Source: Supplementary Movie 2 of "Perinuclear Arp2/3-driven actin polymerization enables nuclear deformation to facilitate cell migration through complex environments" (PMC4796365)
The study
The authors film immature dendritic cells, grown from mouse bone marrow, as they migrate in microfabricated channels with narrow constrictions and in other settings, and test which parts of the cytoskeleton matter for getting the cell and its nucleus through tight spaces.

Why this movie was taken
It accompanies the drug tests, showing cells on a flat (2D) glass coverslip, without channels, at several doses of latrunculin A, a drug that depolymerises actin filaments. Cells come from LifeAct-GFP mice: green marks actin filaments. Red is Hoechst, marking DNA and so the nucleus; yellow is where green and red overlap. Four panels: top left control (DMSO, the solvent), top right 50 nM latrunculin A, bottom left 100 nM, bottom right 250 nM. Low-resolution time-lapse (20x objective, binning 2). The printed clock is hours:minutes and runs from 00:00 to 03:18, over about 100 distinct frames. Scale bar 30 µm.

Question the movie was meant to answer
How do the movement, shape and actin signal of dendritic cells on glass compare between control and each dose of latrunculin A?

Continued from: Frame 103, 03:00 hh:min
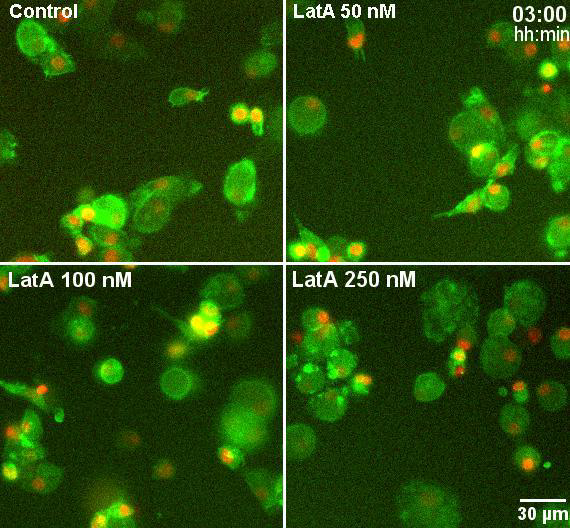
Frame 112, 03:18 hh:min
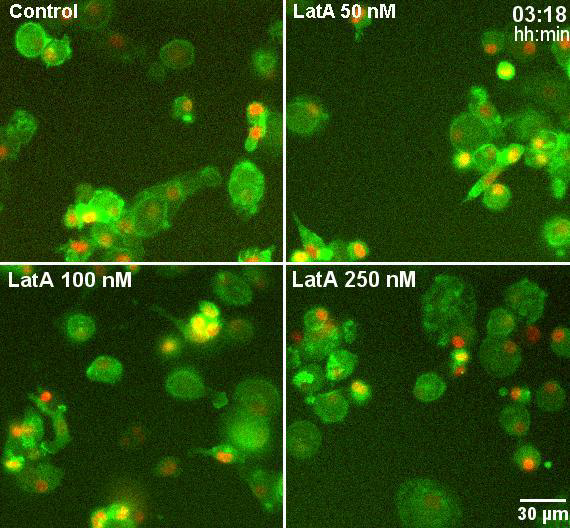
The branched 100 nM spindle again turns protrusion into travel. Its nucleus moves about 24 µm into the swollen arm, mostly by 03:08, while it draws in the arm toward the panel edge; it shortens markedly by 03:16 and ends forked. It has made similar moves in both directions before, so this is one leg of a reversing shuttle. The bright nucleus beside it barely moves and belongs to a neighbour. A large round cell at this dose bulges by 03:12, then extends a thin neck with a swollen LifeAct-positive tip.

At 50 nM, the isolated spindle's nucleus goes about 11 µm one way, 13 µm back by 03:14, then 16 µm out again as its tail withdraws. Another cell also moves back and forth.

In control, the spread cell's lobe lengthens while its nucleus follows by about 9 µm, whereas the isolated compact cell loses its ruffled front and stalls. Two bright cells repeatedly touch and part.

At 250 nM, outlines become lobed or pointed without clear crawling. Higher dose thus mainly costs sustained locomotion, while actin remodelling persists throughout.

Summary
Dendritic cells crawl by extending actin-rich fronts, pulling the nucleus forward and releasing the rear; myosin's part in the pulling is inferred, not shown. The opening card gives over six hours of treatment on fibronectin, so these are cells living with the drug, and LifeAct does not fall further at any dose. Control cells crawled throughout: spread cells advanced lamellae and moved their nuclei about 20–30 µm in 8–14 minutes (00:50, 01:38), while one compact cell ran nearly 70 µm in six minutes (00:58–01:04). At 50 nM, cells extended swollen-tipped processes and then threw the nucleus toward them (00:28, 01:44), often re-using a trailing process and often reversing (03:00, 03:18). At 100 nM, many round cells stayed put, but a branched spindle's nucleus shuttled up to about 34 µm along its body for the whole movie (00:40, 01:06, 03:18), and small cells left a cluster. At 250 nM, cells stayed round and in place while LifeAct patches and folds rearranged; one small round cell that moved tumbled as it went and probably drifted (02:32–02:42). Sequestering of actin monomers probably limits renewal of stable fronts.

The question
Partly answered. Movement: nuclei followed automatically moved a median of about 4.5, 3.1, 3.3 and 1.7 µm in ten minutes at 0, 50, 100 and 250 nM, and the fastest tenth more than 19, 14, 13 and 5 µm. The collapse at 250 nM is clear; 50 and 100 nM are not separated, since crowding confuses tracks there. Shape: lamellae and changing polarity in control, spindles and knobbed processes at 50 nM, mostly round cells with some branched or tailed ones at 100 nM, round or lobed cells at 250 nM. LifeAct is more often patchy, with weaker rims, at 250 nM, already at 00:00, but rims persist in some cells. One field per dose, no pre-drug frames, defocused clusters and drifting cells preclude dose thresholds or a measurement of filament loss.

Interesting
Compact, Hoechst-bright control cells reached about 14 µm/min, against about 9 for a spread cell and almost nothing for fully rounded ones. They may be a distinct maturation state or, if GM-CSF was used, cells of the granulocytic lineage, which it also produces from marrow [PMC6120981]. The difference in peak speed is fairly clear, identity uncertain; track cells, then stain for CD11c, MHC-II and Ly6G.

Nuclei at 50 and 100 nM repeatedly went one way and back. Two anchored ends may compete because neither suppresses the other: in neutrophils, membrane tension from protrusion limits secondary fronts, and 50 nM latrunculin B lowers that tension [PMC4900667]. I am sure of the reversals, but a control spread cell also reversed several times, so excess over control is unproven; measure persistence and membrane tension, inhibit myosin II, or sever one process with a laser.

At 250 nM, the large isolated cell widened gradually from about 24 to 38 µm over the whole movie, losing its rim, while its total LifeAct fell only about 15%. Flattening through reduced cortical tension would fit better than wholesale filament loss, though defocus or swelling could contribute. Widening is clear in this one cell, its cause a guess; combine confocal volume imaging, cortical tension measurements and drug washout.

